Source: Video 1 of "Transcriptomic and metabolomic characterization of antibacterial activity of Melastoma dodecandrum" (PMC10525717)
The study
The authors prepare methanol extracts of the plant, dissolve them in DMSO, and test what they do to bacteria, including growth, survival, membrane integrity, motility and gene expression in Pseudomonas aeruginosa.

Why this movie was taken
It is the vehicle control of a pair; the other movie shows cells given 1 mg/mL extract. Here P. aeruginosa PAO1 received only the matching volume of DMSO (about 0.1% v/v). By the paper's staining protocol, which probably applies to this movie, cells were allowed to attach for 10 min in a poly-L-lysine-treated chamber slide, washed, treated for 10 min, washed again, stained with LIVE/DEAD dye and imaged by epifluorescence. Green is most likely SYTO 9, a nucleic acid dye that enters all cells; the kit's red dye, propidium iodide, enters only cells with damaged membranes. The frames shown appear to contain only the green channel. Single field, 29 frames; frame interval not stated. Scale bars 20 µm.

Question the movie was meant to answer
Do the bacteria move after treatment with DMSO alone, and if so, how many and in what way, as a baseline for comparison with extract-treated cells?

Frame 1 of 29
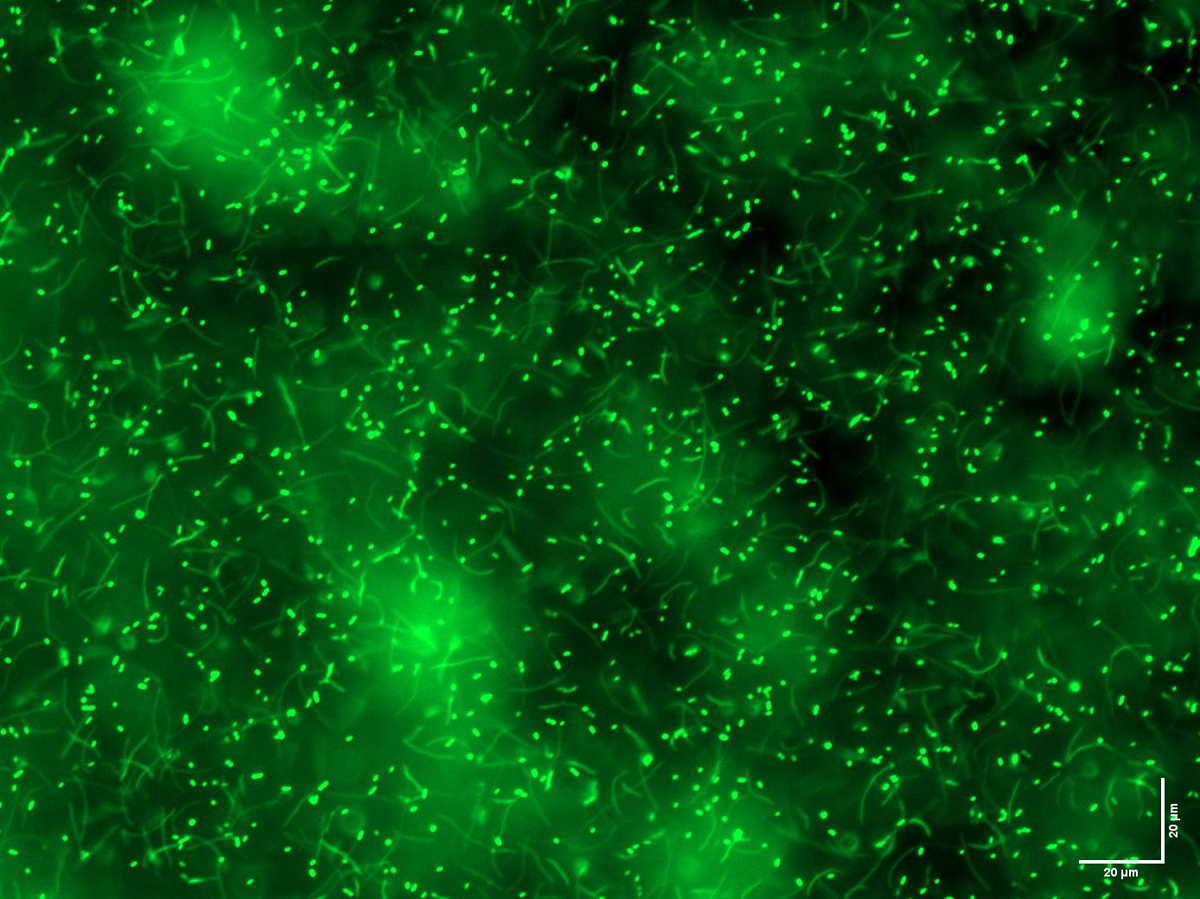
Pseudomonas aeruginosa PAO1 is a rod about 1 to 2 µm long that swims by turning a single polar flagellum, driven by ions flowing down the gradient across its inner membrane. It can also crawl slowly over surfaces by retracting type IV pili. Swimming therefore tests two things: an intact flagellar motor and an energised membrane. This control asks how much swimming survives DMSO, staining and contact with poly-L-lysine, so that any loss with extract can be attributed to the plant compounds.

The population already looks split. Many cells appear as compact, bright rods, as expected of bacteria held still on the coated glass. Among them lie many fainter, curved threads, often 10 µm or longer. These are probably swimmers whose SYTO 9 light was smeared along their path during one exposure; filamentous cells would be expected to look brighter and to persist in later frames. The bends fit swimming near a surface, where drag on the counter-rotating body and flagellum curves the track. The diffuse glows are probably clumps or cells above the focal plane.

One frame cannot prove movement, and SYTO 9 alone does not report viability, since it also stains membrane-damaged cells.

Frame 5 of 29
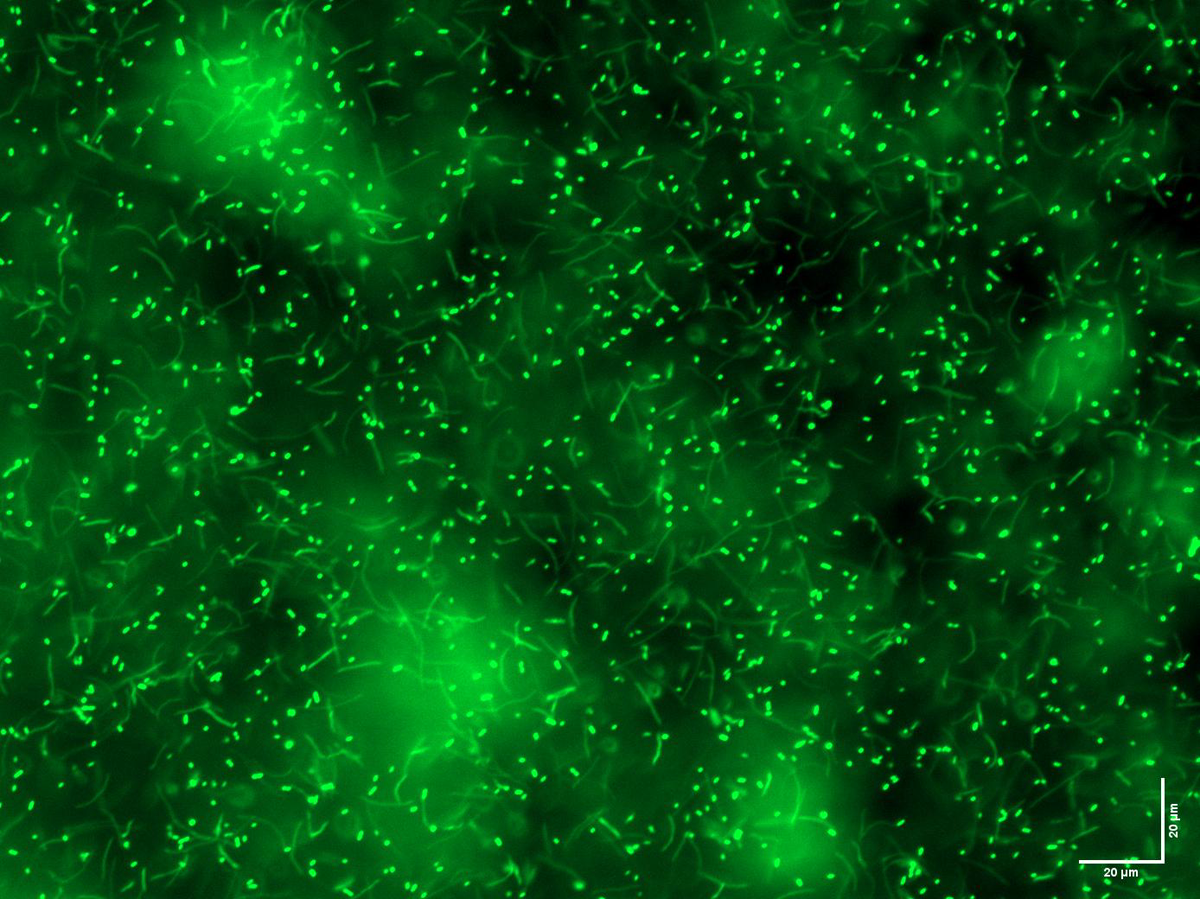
The swimmers are now confirmed: the curved threads form a new set in every frame, whereas many compact rods, including a small cluster near the right-hand cloud, keep their positions. Long filamentous cells would have persisted, so each thread is best read as the path of one cell during the exposure. The paths run in all directions, which argues against fluid flow, and many reach about 10 µm, too far and too smooth for Brownian motion in a brief exposure. Flagella must be driving these cells, so after DMSO and staining their motors still turn and their inner membranes still hold an ion gradient.

The stationary rods are probably stuck to poly-L-lysine; their stillness says nothing about whether they are alive.

The diffuse clouds shift and change outline between frames, so they are not fixed to the glass. They are probably loose, out-of-focus groups of cells drifting or being stirred by swimmers.

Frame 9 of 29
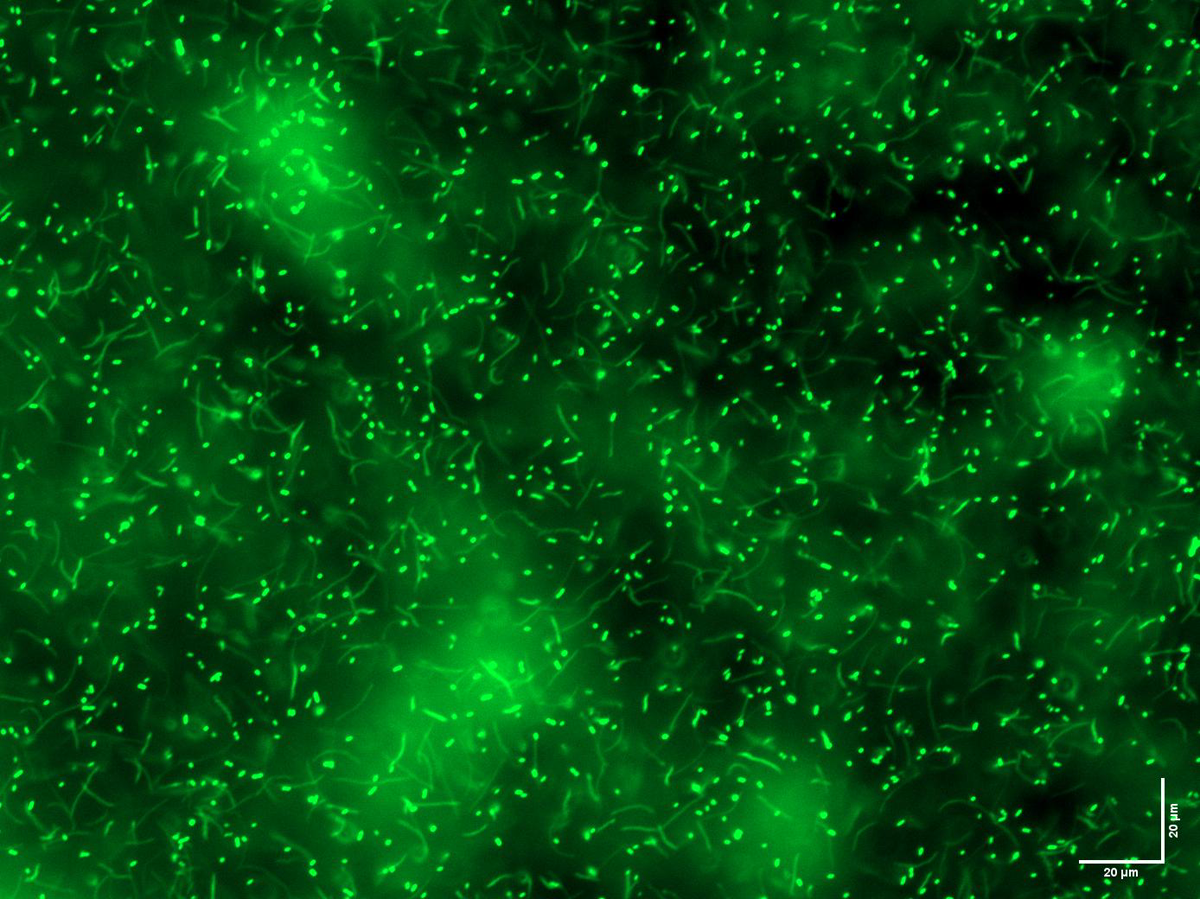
The population keeps swimming with no visible decline: each frame holds a fresh, dense set of paths, most still smooth arcs of several micrometres or more. Motors and ion gradient therefore hold up across this interval, although single swimmers cannot be linked between frames to give speeds. A few paths bend sharply into hooks or V shapes. P. aeruginosa is known to change direction by reversing its polar flagellum, so these may be reversals, but two crossing swimmers could look the same.

Many attached rods, including pairs beside the right-hand cloud, stay in place, so the glass still holds a separate, non-swimming group.

The clouds outlast individual paths and move progressively by different amounts: the upper-left one shifts roughly 15 µm, the right-hand one much less. Uniform flow or stage drift would not do this. They are probably loose clumps pushed by swimmers or local currents, though swimmers continually joining and leaving could also sustain them.

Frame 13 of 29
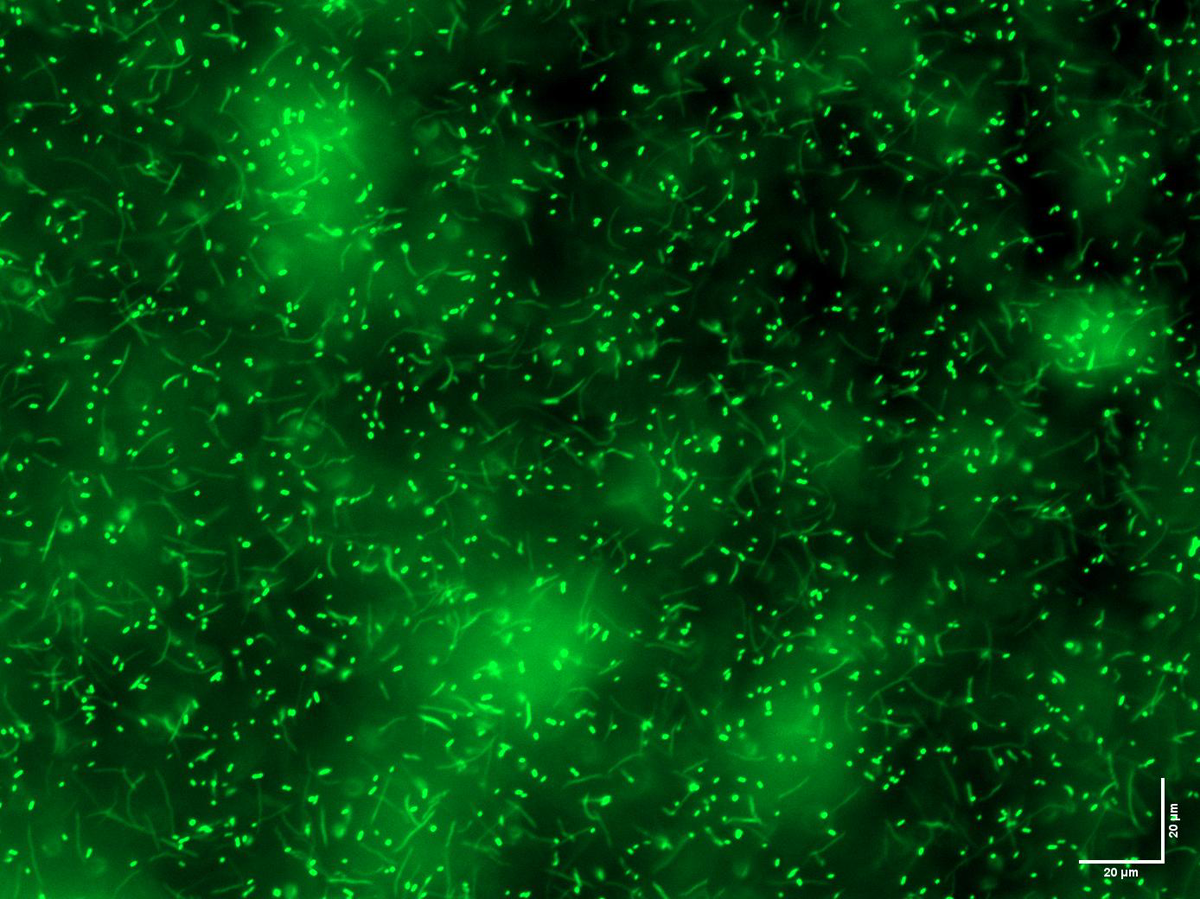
The attached and swimming groups both persist, so DMSO-treated cells still power their flagella. Each frame carries a new set of smooth arcs in all directions, about as many as before, while landmarks such as the short column of rods near the centre and the bright group at the right edge stay exactly in place. The in-focus paths are on average only slightly shorter than at the start, about 7.3 against 8 µm, too small a change to read as loss of motor power on its own.

The clouds now trade behaviour. The upper-left one almost stops, moving about 4 µm, and the lower-right one, nearly still in the previous interval, advances up the field by roughly 20 µm. The right-hand one reverses: it had been creeping down and now goes up by about 10 µm, while the lower-central one moves about 12 µm right and slightly up. They pass over rods that do not move, so they lie above the attached layer. A largely shared upward direction on one side suggests a weak local current carrying loose clumps, probably more than random pushing by swimmers, and the reversal means that this current changes with time. Whether they are compact aggregates or dense swarms of swimmers remains unresolved at this focus.

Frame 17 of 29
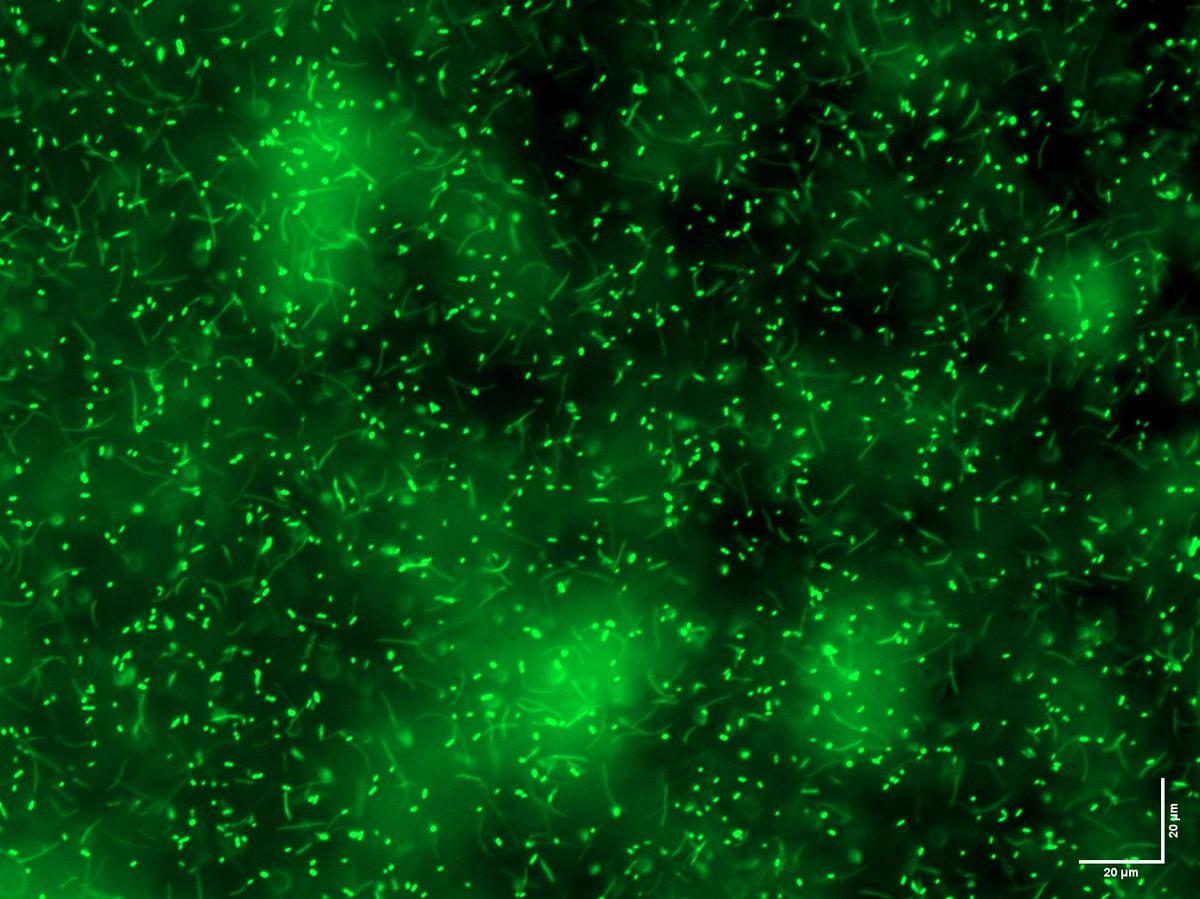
Swimming continues: each frame carries a new, dense set of arcs pointing in all directions, while the column of attached rods near the centre stays fixed. The number of paths in focus is unchanged, so the flagellar motors of these cells are still powered, but compact bright rods that do not stay put have become somewhat more common, so some swimmers may be slower or pausing more.

Three of the clouds keep travelling. The lower-central one moves right and down by about 14 µm, the lower-right one right and up by about 19 µm, and the right-hand one up and slightly left by about 9 µm. The upper-left one hardly moves as a whole, about 3 µm, and mainly stretches along its length. The flow therefore reaches beyond the right side of the field but is uneven, and these directions do not establish one field-wide circulation. Gentle convection, evaporation or residual motion from washing could drive it; stirring by the swimmers is possible.

This current does not explain the threads. Clouds advance only about 3 µm in a typical frame step, whereas many swimmers cover about 10 µm within one exposure, in unrelated directions. Those cells are therefore propelling themselves, though drifting cells could add some displacement to a simple motility count.

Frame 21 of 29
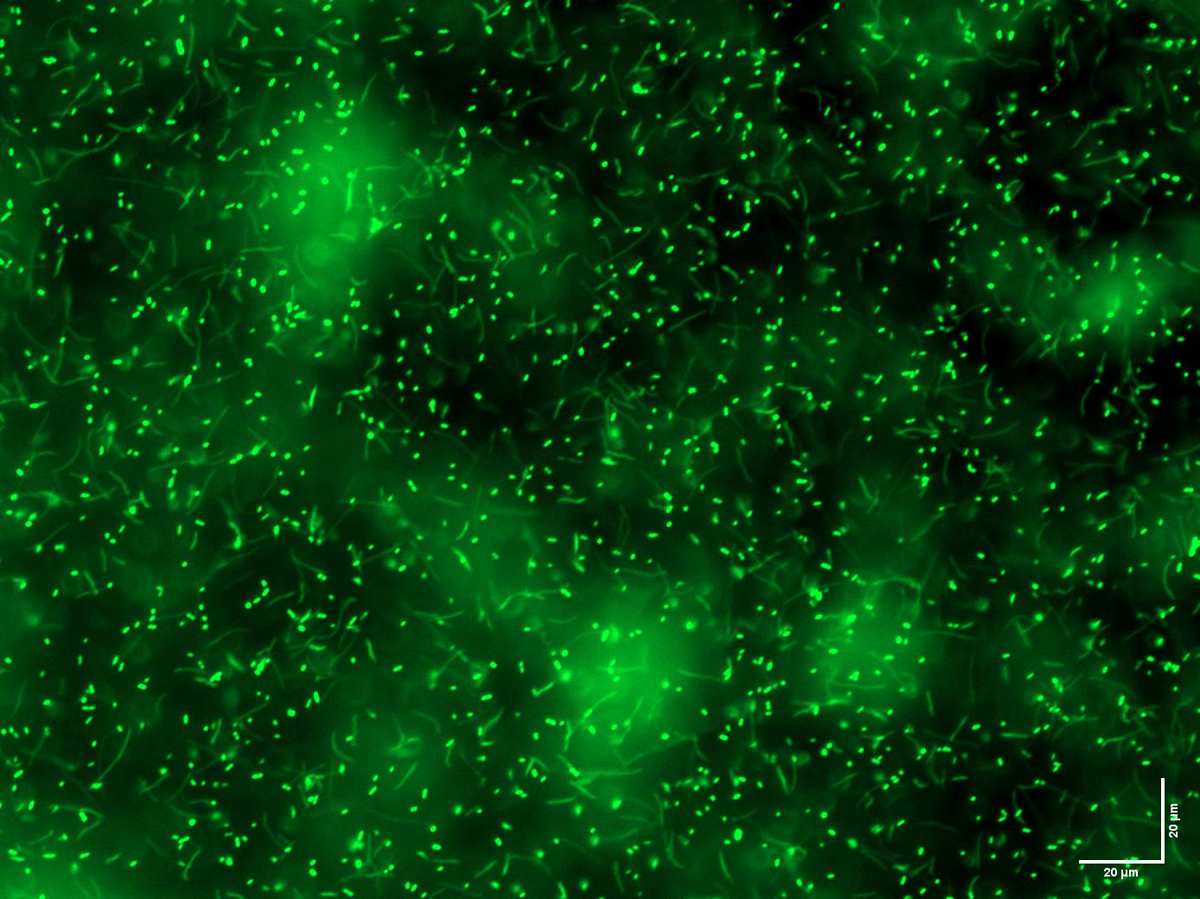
Many cells still swim, with fresh arcs in unrelated directions in every frame, so these DMSO-treated cells are still powering their flagella. The central column of rods stays attached, but other compact rods are present in one frame and gone in the next, and these have become more numerous: about 220 per frame, against about 175 at the start. P. aeruginosa is known to pause between swims (PMC4817248), so these are probably swimmers that were slow, paused, turning or heading along the optical axis during the exposure. Counting every compact rod as immobile would therefore underestimate motility. As they increase, paths over 10 µm become fewer, which fits a mild slowing, though bleaching of the dye would also hide the faint ends of paths.

The clouds still do not move as one. The lower-central cloud goes right by about 10 µm, the lower-right one creeps up by about 8 µm, the upper-left one drifts mostly down by about 7 µm, and the right-hand one now goes right by about 8 µm instead of up and left. Flow above the glass is probably uneven and changing. The right-hand cloud also stretches from a compact patch into an oblique streak with a trailing arm, which suggests a loose, deformable group of cells rather than a rigid aggregate, although tilting or a focus change could contribute.

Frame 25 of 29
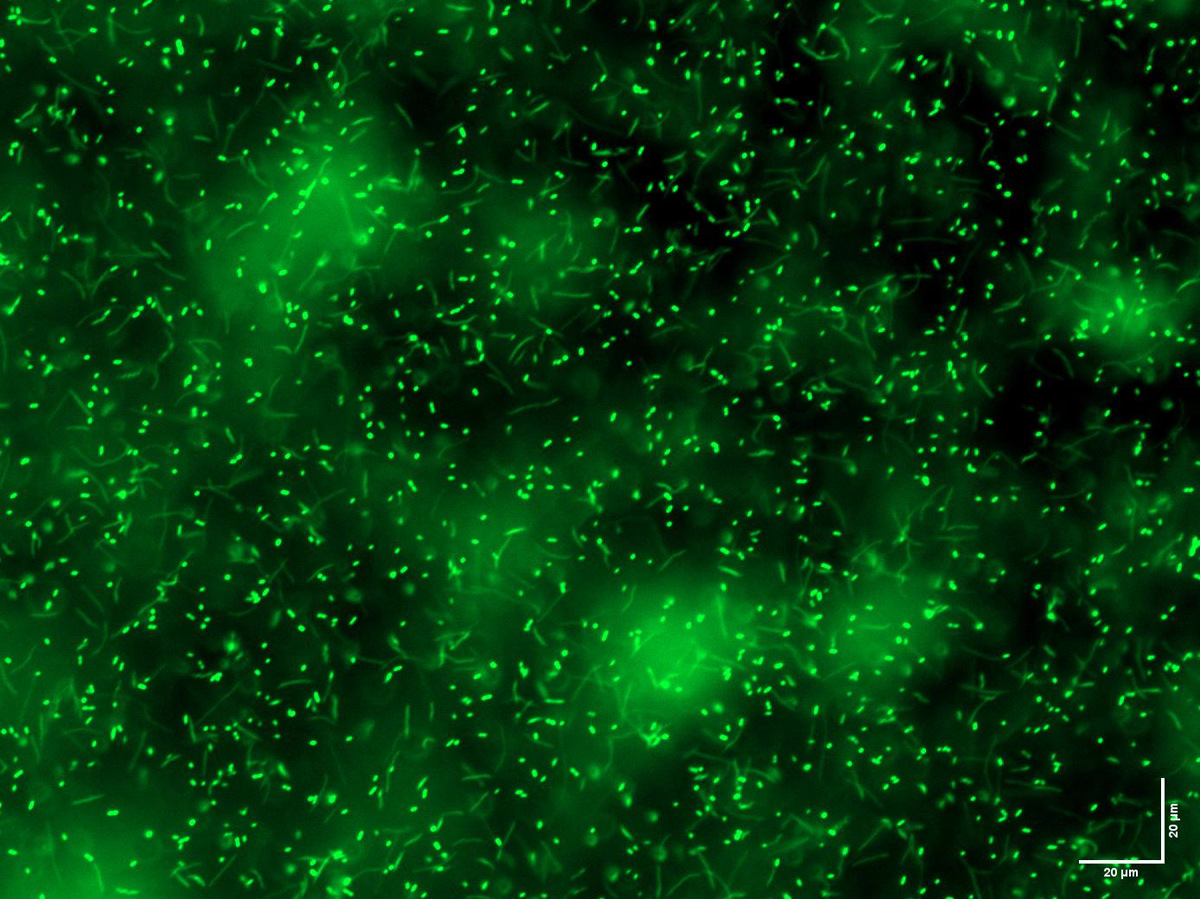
The bacteria keep swimming in unrelated directions, and the number of in-focus paths is still close to that at the start. The paths are on average shorter, about 7 µm instead of 8, and bright compact rods that vanish by the next frame are now about twice as common. Bleaching of SYTO 9 would shorten visible paths by hiding faint ends, but it cannot add bright compact rods. Some swimmers therefore probably now move more slowly, pause more or head more steeply through the focal plane; nothing here tells which. The central column of rods stays bound to the coated glass throughout. One set of paths meets in a star shape beside the lower-right cloud in the current frame. This is probably several swimmers crossing during one exposure, and it shows why hooks and V shapes alone cannot be counted as flagellar reversals.

The clouds mainly change shape. The upper-left one barely advances but spreads obliquely, and the right-hand one loses most of its trailing arm and becomes compact again. The lower-central one drifts about 14 µm and the lower-right one about 6 µm, both right and slightly up. Such reshaping strengthens the case for loose groups of cells, probably sheared by uneven flow, with swimmers perhaps joining or leaving. Tilting or movement through focus could still contribute.

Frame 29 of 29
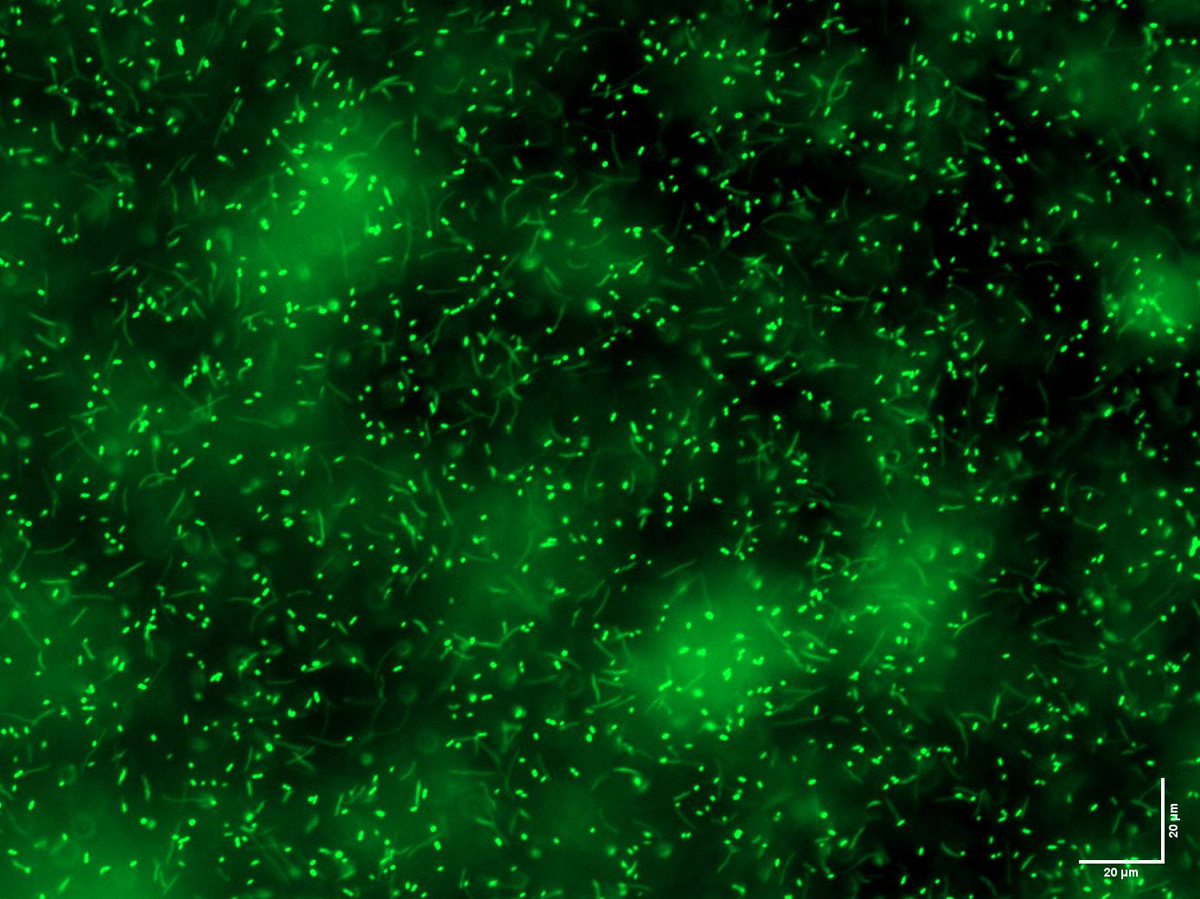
The bacteria swim to the last frame: new arcs still point in unrelated directions, while the central column of rods stays attached. Flagellar power has therefore lasted the whole recording, giving the extract movie a clearly motile baseline. That baseline is not quite flat. About as many paths are in focus as at the start, but their typical length is now just under 7 µm rather than 8, and bright compact rods that come and go are about twice as common. Dye bleaching can account for some of the shortening but not for the extra compact rods, so mild slowing or more frequent pausing is likely. Light, oxygen loss, dye or DMSO could cause it; without untreated cells and a frame interval they cannot be separated. The attached rods' viability remains unknown.

Faint hollow rings among the sharp cells are probably bacteria out of focus, so the population occupies a depth of fluid and swimmers can vanish by leaving the focal plane. A single-plane count would miss some of them.

The lower-central and right-hand clouds each move about 9 µm right and the lower-right one about 11 µm right and up, while the upper-left one barely shifts. Uneven flow remains the likeliest carrier, but the clouds' makeup is unresolved.

